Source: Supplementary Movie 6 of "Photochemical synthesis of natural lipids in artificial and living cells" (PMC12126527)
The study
The authors work on a cell-free, light-driven reaction in water that joins a single-chain lysolipid to a fatty-acid ester (NHPI ester) to make the two-chain phospholipid POPC. The reaction uses a reducing agent (BNAH) and a dye photocatalyst, eosin Y, excited by green light. They film the mixture on a glass slide under a coverslip to see what lipid structures are present and how they behave.

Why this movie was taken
It is a no-green-light control. The vesicles were already formed in situ on the slide and are then followed without green light; companion movies follow such vesicles under green light (530-580 nm from the microscope). There are no living cells. The paper's slide imaging is phase contrast, and the frames are a single greyscale panel with no fluorescent marker. The movie covers 20 min; no clock is printed and the frame interval is not stated. A white scale bar is at lower right, but its length is not given. The exact mixture for this movie is not stated.

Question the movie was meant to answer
What, if anything, happens to the number, size, shape and position of the vesicles over time without green light?

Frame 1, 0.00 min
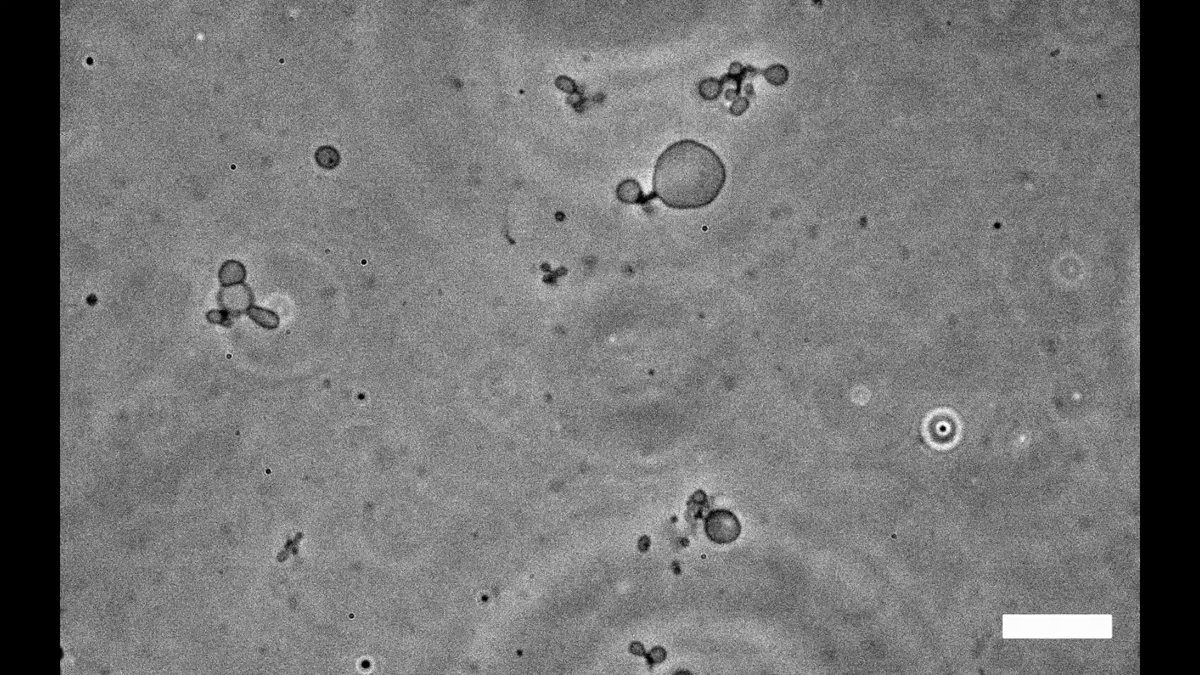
The system is a cell-free lipid mixture in water, in which new two-chain phospholipid can assemble into membranes. Under green light, excited eosin Y, with BNAH as electron donor, activates the NHPI ester. Such esters generally serve as precursors of carbon radicals (PMC13062925), so the ester's hydrocarbon chain probably joins the lysolipid this way to give POPC. Lysolipids generally favour micelles, whereas roughly cylindrical POPC packs into bilayers that close into vesicles; in another system, coupling lysolipids to a second chain made vesicles grow (PMC6336818). This control asks what already-formed vesicles do when green light is withheld and that supply should stop.

At the start, the vesicles are sparse and very unequal in size. The largest is nearly round, with a thin dark rim and an interior almost as bright as the surrounding water, as expected for a few bilayers enclosing solution rather than solid lipid. It connects to a smaller vesicle through a dense junction. Other vesicles form clusters with rounded or pear-shaped lobes around similar dark material, probably concentrated lipid, although one image cannot distinguish budding from adhesion or arrested fusion. Small dense particles scattered between them may be compact lipid aggregates, ester droplets or tiny vesicles; phase contrast cannot identify them. This arrangement is the baseline for vesicle number, size, shape and position.

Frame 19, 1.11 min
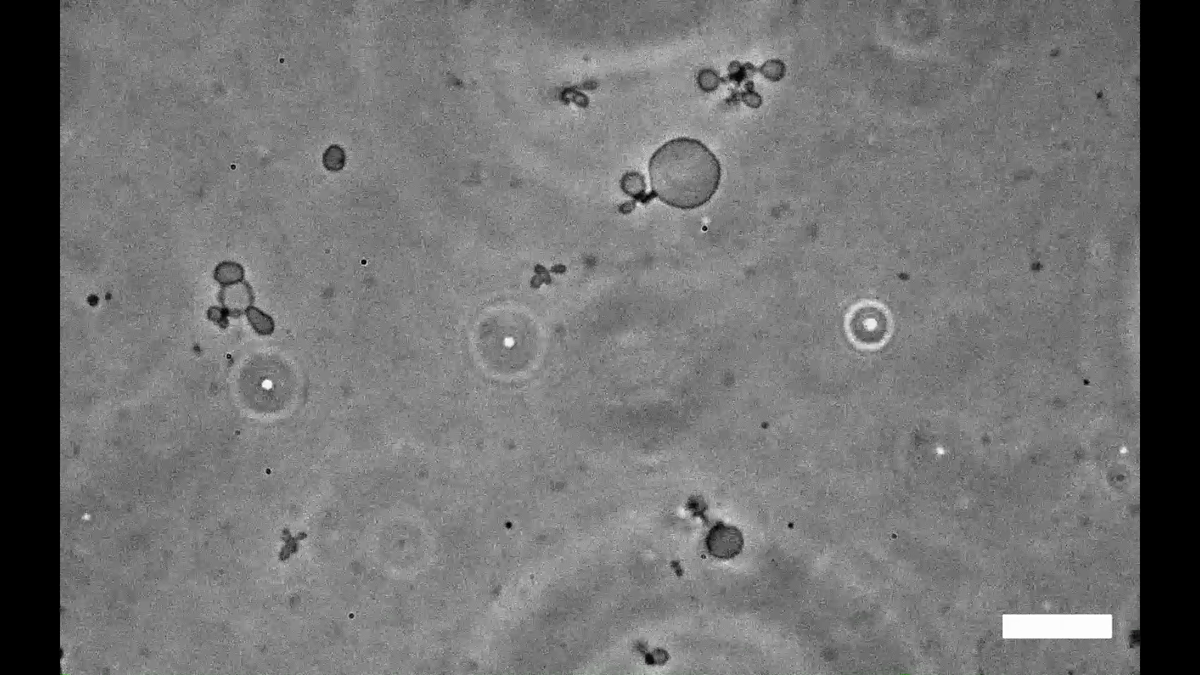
The vesicles keep their attachments and close to their starting sizes while thermal motion jostles them; nothing here requires new POPC. The largest vesicle stays about the same diameter and remains tethered to its neighbour through the dense junction. The pear-shaped lobe on the multi-lobed cluster swings downward, then partly back, without detaching, and the smaller clusters turn and rearrange their lobes. These flexible links favour adhesion or thin lipid necks over rigid fusion, though they do not rule out stalled budding.

A small lobe beside the largest vesicle's junction, only a faint blur at first, becomes sharp midway through the interval and persists. It could be a newly formed bud, but with a blur already there and no measurable change in its neighbours, it was more probably existing lipid that rotated into focus. The loose particles wander and change their ring patterns as they move in depth, so their appearance or loss is not evidence of vesicle formation or rupture. The largest, untethered and lower single vesicles shift in different directions by small amounts, so they are not simply carried by a drifting stage.

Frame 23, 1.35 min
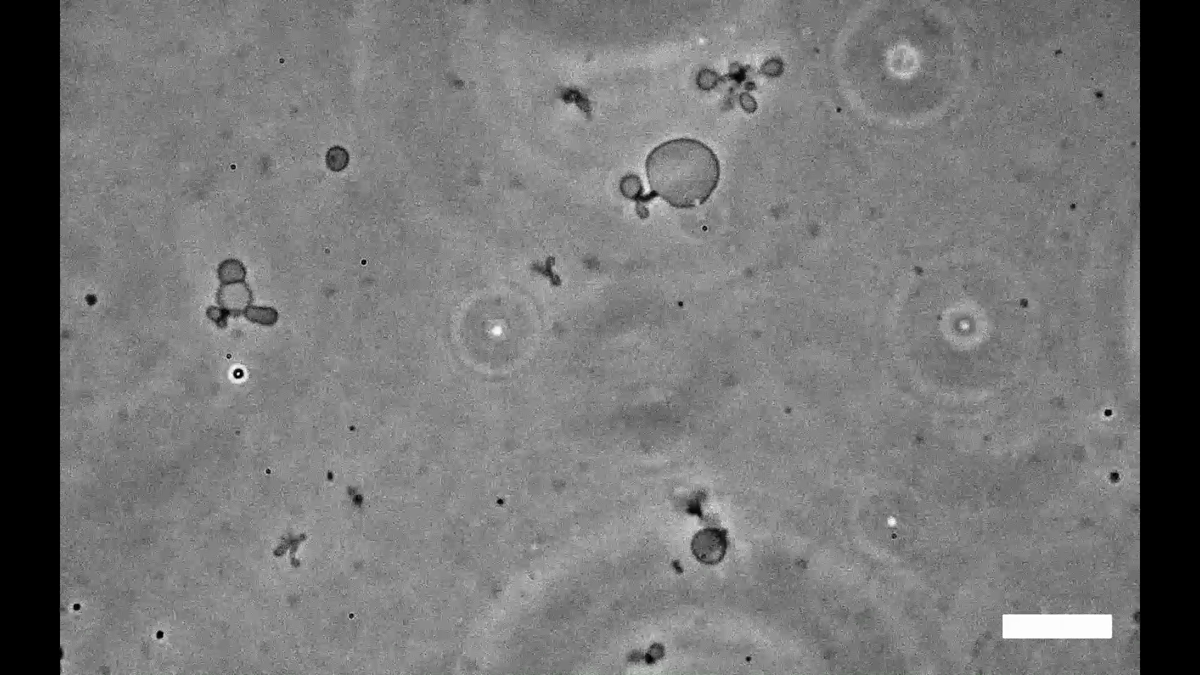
The vesicles still only flex and swivel on their attachments, as expected for fluid membranes in a thermal bath with no new lipid supply. On the multi-lobed cluster, the pear-shaped lobe swings back outward, reversing its earlier downward swing, while the upper lobe tilts and rights itself. The small lobe at the largest vesicle's junction also pivots without clearly enlarging, which supports existing lipid on a hinge rather than a growing bud.

The largest vesicle keeps roughly its size but shifts between nearly round and slightly flattened or uneven outlines. Its bilayer is therefore probably under low tension, with a little spare area for thermal undulations; growth is not needed to explain this. The darker tethered vesicle moves sideways while its attached dense material stays nearly in place, and small grains appear along the link at times. This suggests a compliant lipid strand, although loose particles passing nearby could look similar. No vesicle clearly divides, fuses or bursts.

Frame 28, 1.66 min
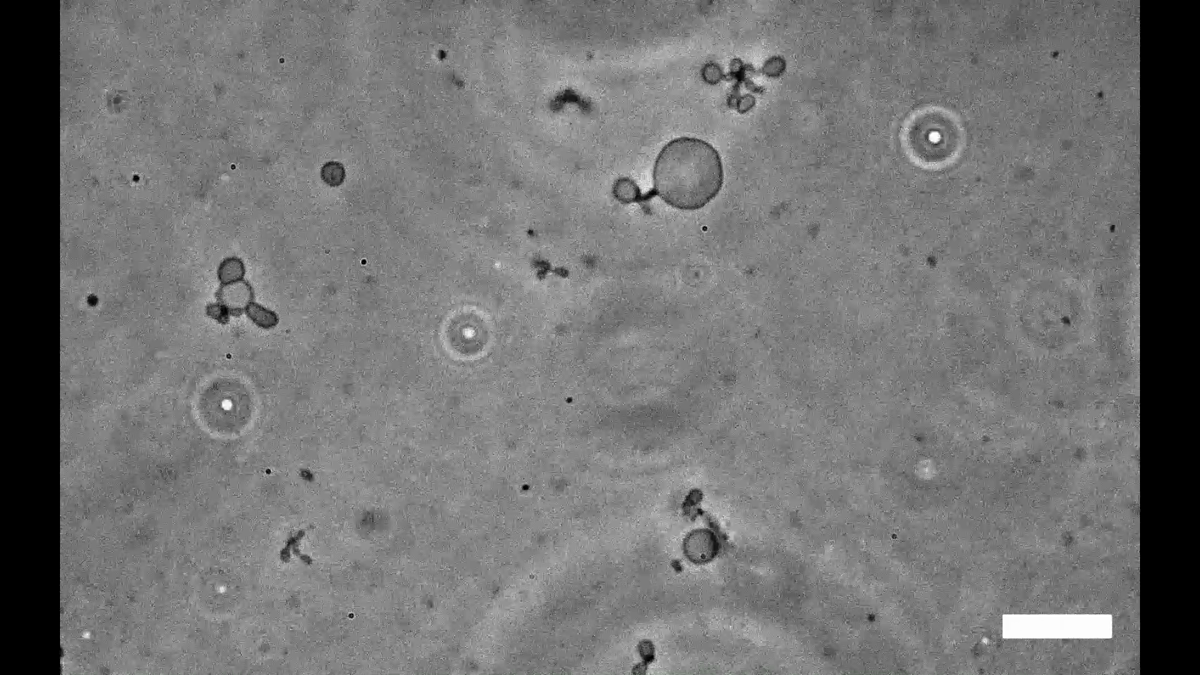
The vesicles still show only thermal flexing and tumbling, with no sign of added membrane. The largest alternates between nearly round and bluntly four-sided outlines, ending slightly taller than wide. The untethered vesicle also briefly flattens, then rounds up. These reversals fit floppy bilayers with a little spare area, not progressive growth.

The small lobe beside the largest vesicle's junction stays visible through most of the interval, then fades almost completely while its neighbours keep their sizes. It probably swung out of focus, which weakens the budding reading further. In the multi-lobed cluster near the largest vesicle, another lobe comes into view beside the central dense material and the lower lobes swing together, probably because the whole assembly is turning in depth. The dense material by the lower single vesicle spreads into a grainy strand along its side, suggesting flexible, loosely linked lipid. No vesicle clearly divides, fuses or bursts.

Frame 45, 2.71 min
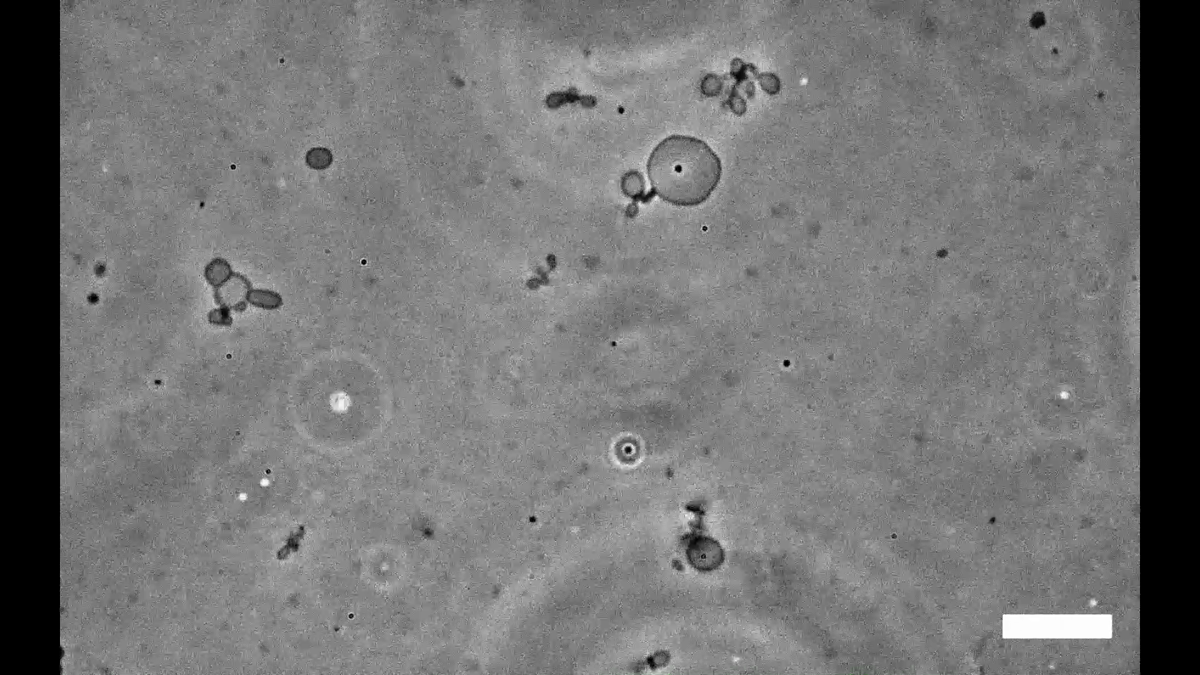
Without a new lipid supply, the vesicles keep their connections and approximate sizes while thermal motion rearranges them. The small lobe that faded beside the largest vesicle's junction reappears early in the interval, weakens again, then ends clearly visible at similar size. Its neighbours show no matching loss or gain, so it most likely hinges in and out of focus rather than budding and being reabsorbed.

The pear-shaped lobe swings down beside its host, then back up until it projects sideways, staying attached throughout. Such a wide arc suggests a small, fluid contact or a narrow lipid neck, not a broad rigid seal. The untethered vesicle wanders one way, reverses, and ends slightly oval, consistent with diffusion and a low-tension bilayer.

A dense particle overlaps the largest vesicle at the end, but its sudden arrival suggests that it lies above or below the membrane; it is not evidence of uptake or an internal vesicle. No clear division, fusion or rupture occurs.

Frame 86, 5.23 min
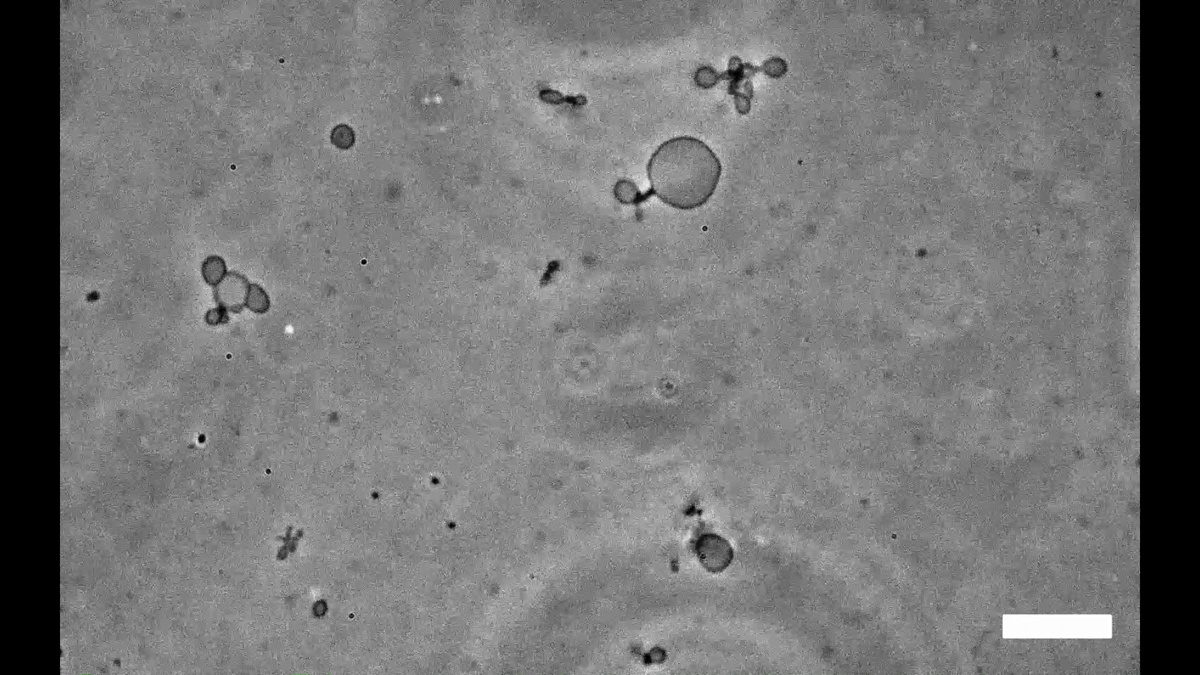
Without green light, the vesicles keep turning on their attachments. The largest is only about 1% wider than at the start, too little to claim growth from this interval, and the dense particle that overlapped it is soon gone while the membrane stays intact, so it was passing above or below. The pear-shaped lobe swings upward by about 3 min and settles against its host's flank, then stays there, ending shorter and broader with a wide contact. Adhesion spreading along the host could explain this, as could tilt or a low-tension bilayer changing shape.

The small clusters show best how orientation can mimic budding. The chain near the largest vesicle opens into a several-lobed star, then returns to a line. The strand beside the lower single vesicle briefly resolves into rounded lobes before becoming compact again, so it probably includes small vesicles as well as dense lipid. The lobe at the largest vesicle's junction fades again.

The untethered vesicle wanders away, then partly back, consistent with diffusion. No clear division, fusion or rupture is visible.

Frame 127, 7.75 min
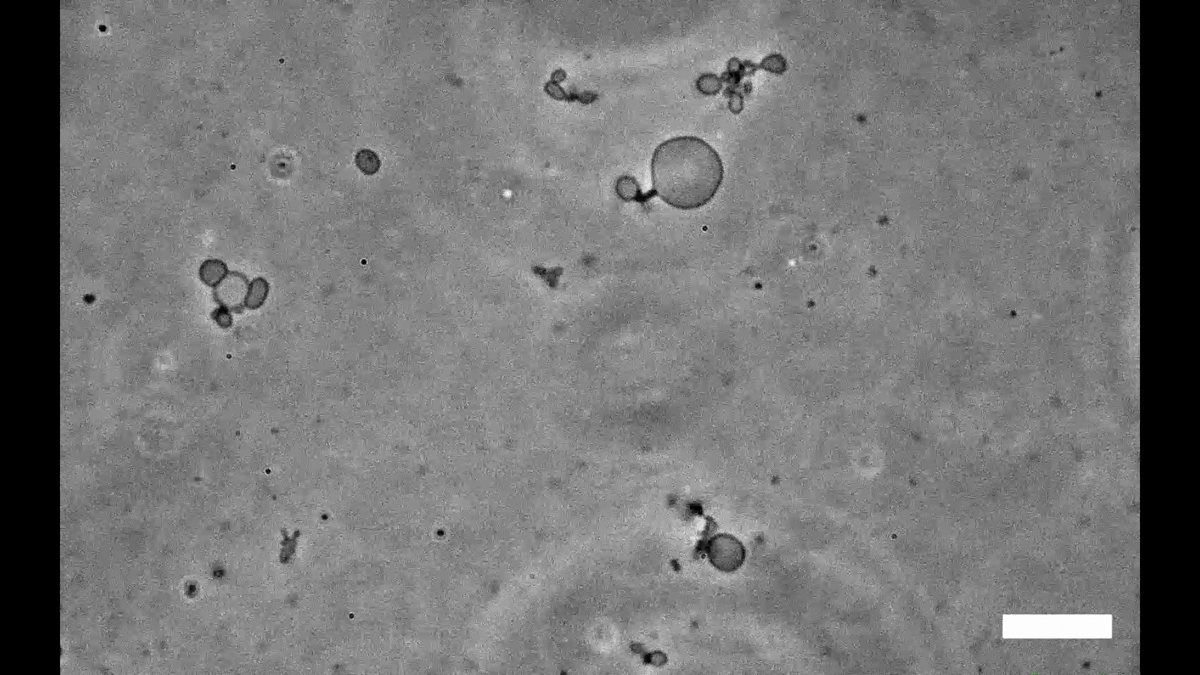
The vesicles keep their attachments while thermal motion rearranges the assemblies. The largest vesicle becomes slightly taller than wide, then returns to a nearly round outline, now about 2-3% wider than at the start while the untethered vesicle is unchanged. Such slow widening could mean a little lipid taken up from its surroundings, swelling or slight flattening; it is not yet evidence of new POPC. Its link to the smaller neighbour straightens and bends again, as a soft lipid strand would.

The small chain nearby is the most mobile. It closes up and then opens into a wide angle, with one lobe held out on a thin thread, before partly folding. The lobes stay joined even when spread, which favours flexible lipid threads over broad adhesive contacts. Beside the lower single vesicle, a faint curved strand appears on the free side and then disappears, probably a loose chain swinging or drifting through focus.

The untethered vesicle wanders toward the largest. A tiny free vesicle near the lower-left star-shaped cluster can no longer be identified with confidence; drift out of focus is likelier than rupture, but neither is shown.

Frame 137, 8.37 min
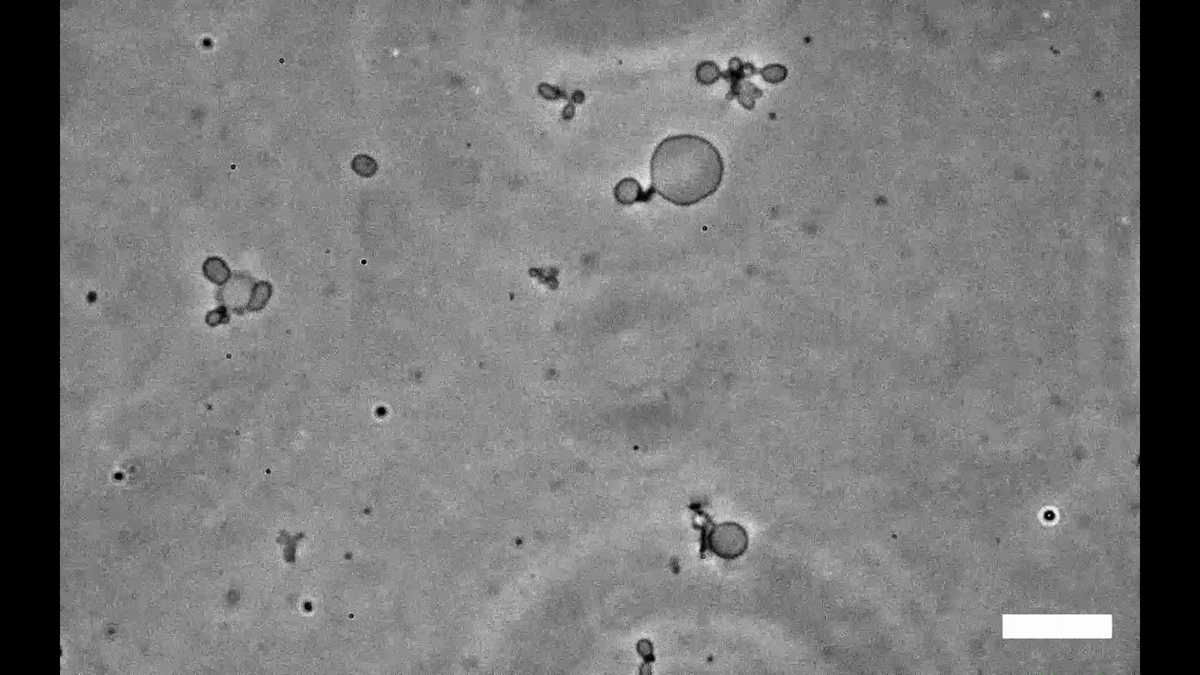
Without light-driven lipid supply, the assemblies keep tumbling and flexing while the vesicles hold their sizes. The largest shows only a faintly uneven outline, and the small lobe at its junction reappears once and is soon lost, again fitting a hinge through focus. The nearby chain swings its lobes into a three-armed form without losing them.

In the multi-lobed cluster on the left, the outer vesicles pivot around the pale central one, whose sharp rim becomes diffuse. With its neighbours unchanged in size, it has probably shifted in depth rather than lost membrane. The small aggregate between this cluster and the largest vesicle narrows to a dense rod, then shows separate lobes again, as a fairly flat cluster would when turned edge-on.

A small doublet briefly sharpens beside the lower single vesicle. No neck links them and the vesicle does not shrink, so passing free lipid is likelier than a shed bud. A wavy filament below the untethered vesicle is equally fleeting, perhaps a drifting lipid thread. No division, fusion or rupture is evident.

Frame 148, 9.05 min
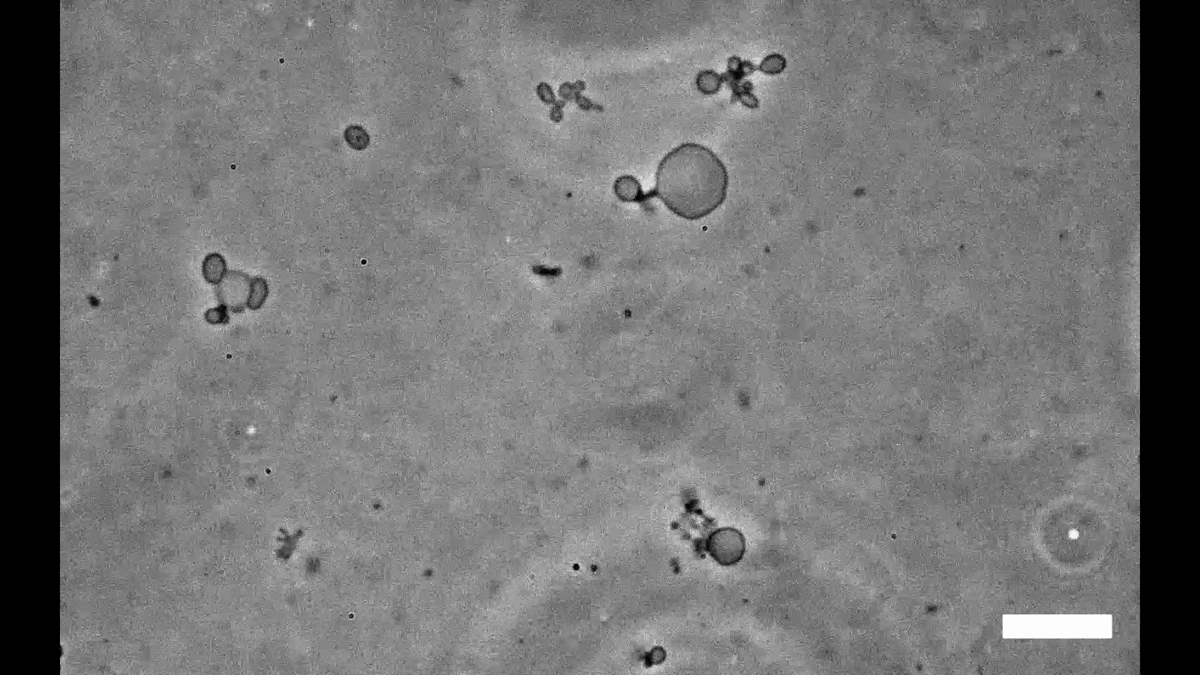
Without green light, the assemblies still unfold and turn, with no growth visible over this short interval. The chain near the largest vesicle first folds tightly, then opens into a zigzag of about five or six lobes ending in a thin tail. New lobes could suggest budding or pearling, but this chain has shown a many-lobed form before, so lobes hidden by overlap have more probably swung into view.

The small aggregate below it behaves differently. It stays a dense rod and makes about a quarter turn within seconds, then turns back, as a compact or flat cluster seen edge-on would.

The small lobe at the largest vesicle's junction appears, vanishes, returns on a short stalk in changing directions, and is lost again, which strengthens the hinge reading. Near the end, the largest vesicle slides by about a fifth of its diameter while the left cluster stays put, so its tether gives or its hold on the glass slips rather than the whole field moving. It ends slightly taller than wide, within its earlier fluctuations. Beside the lower single vesicle, the dense strand loosens into a grainy cluster while the vesicle keeps its size. No division, fusion or rupture is evident.

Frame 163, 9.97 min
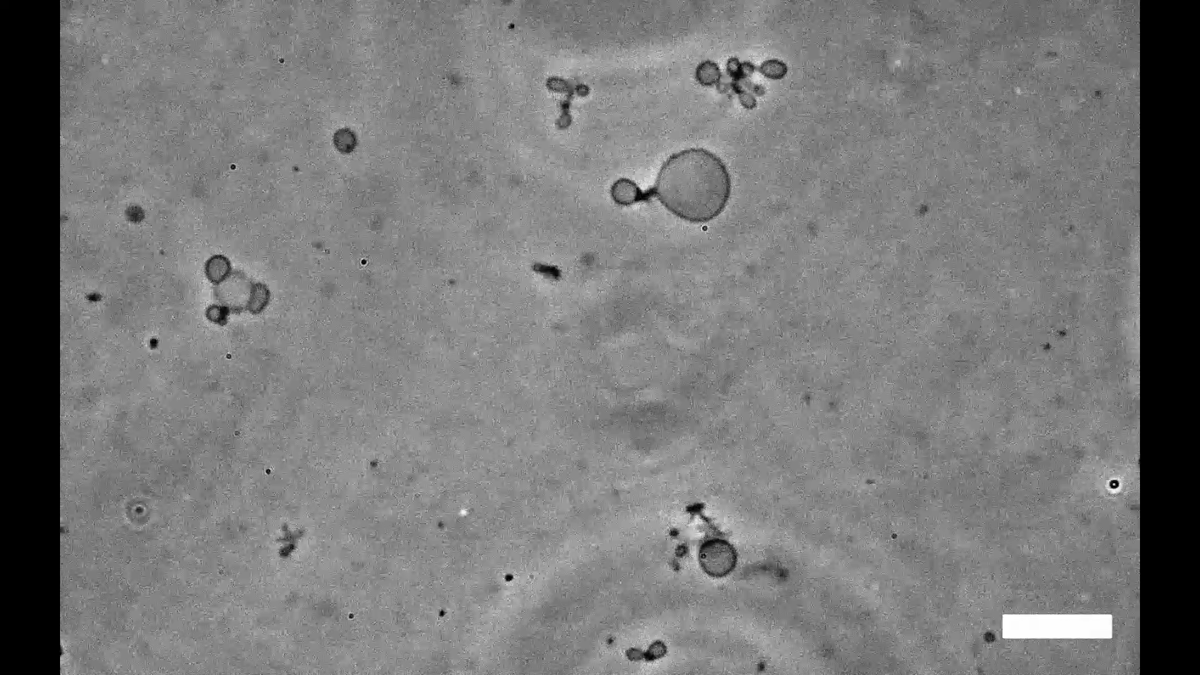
Without light-driven lipid supply, the assemblies keep swivelling and unfolding. The clearest case is the doublet at the lower edge. It opens into two lobes on dense material, closes to one visible vesicle, then spreads again with both lobes resolved. That reversal fits a partner hinging out from overlap rather than a bud growing.

The lower single vesicle briefly turns blunt-sided, then rounds up at about the same diameter, as a low-tension bilayer could. Its strand spreads into a loose, knotted frame of small lobes around clear water, while a blurred strand reappears on its free side, probably lipid swinging or drifting near focus. The dot now inside its outline stays fixed as the vesicle shifts, so it is not cargo.

The largest vesicle stays in its shifted position. The chain near it refolds into three arms, and the junction lobe comes and goes. The small rod turns again but also bends and shows lumps, so it is a flexible cluster of small bodies rather than a stiff plate. No division, fusion or rupture is evident.

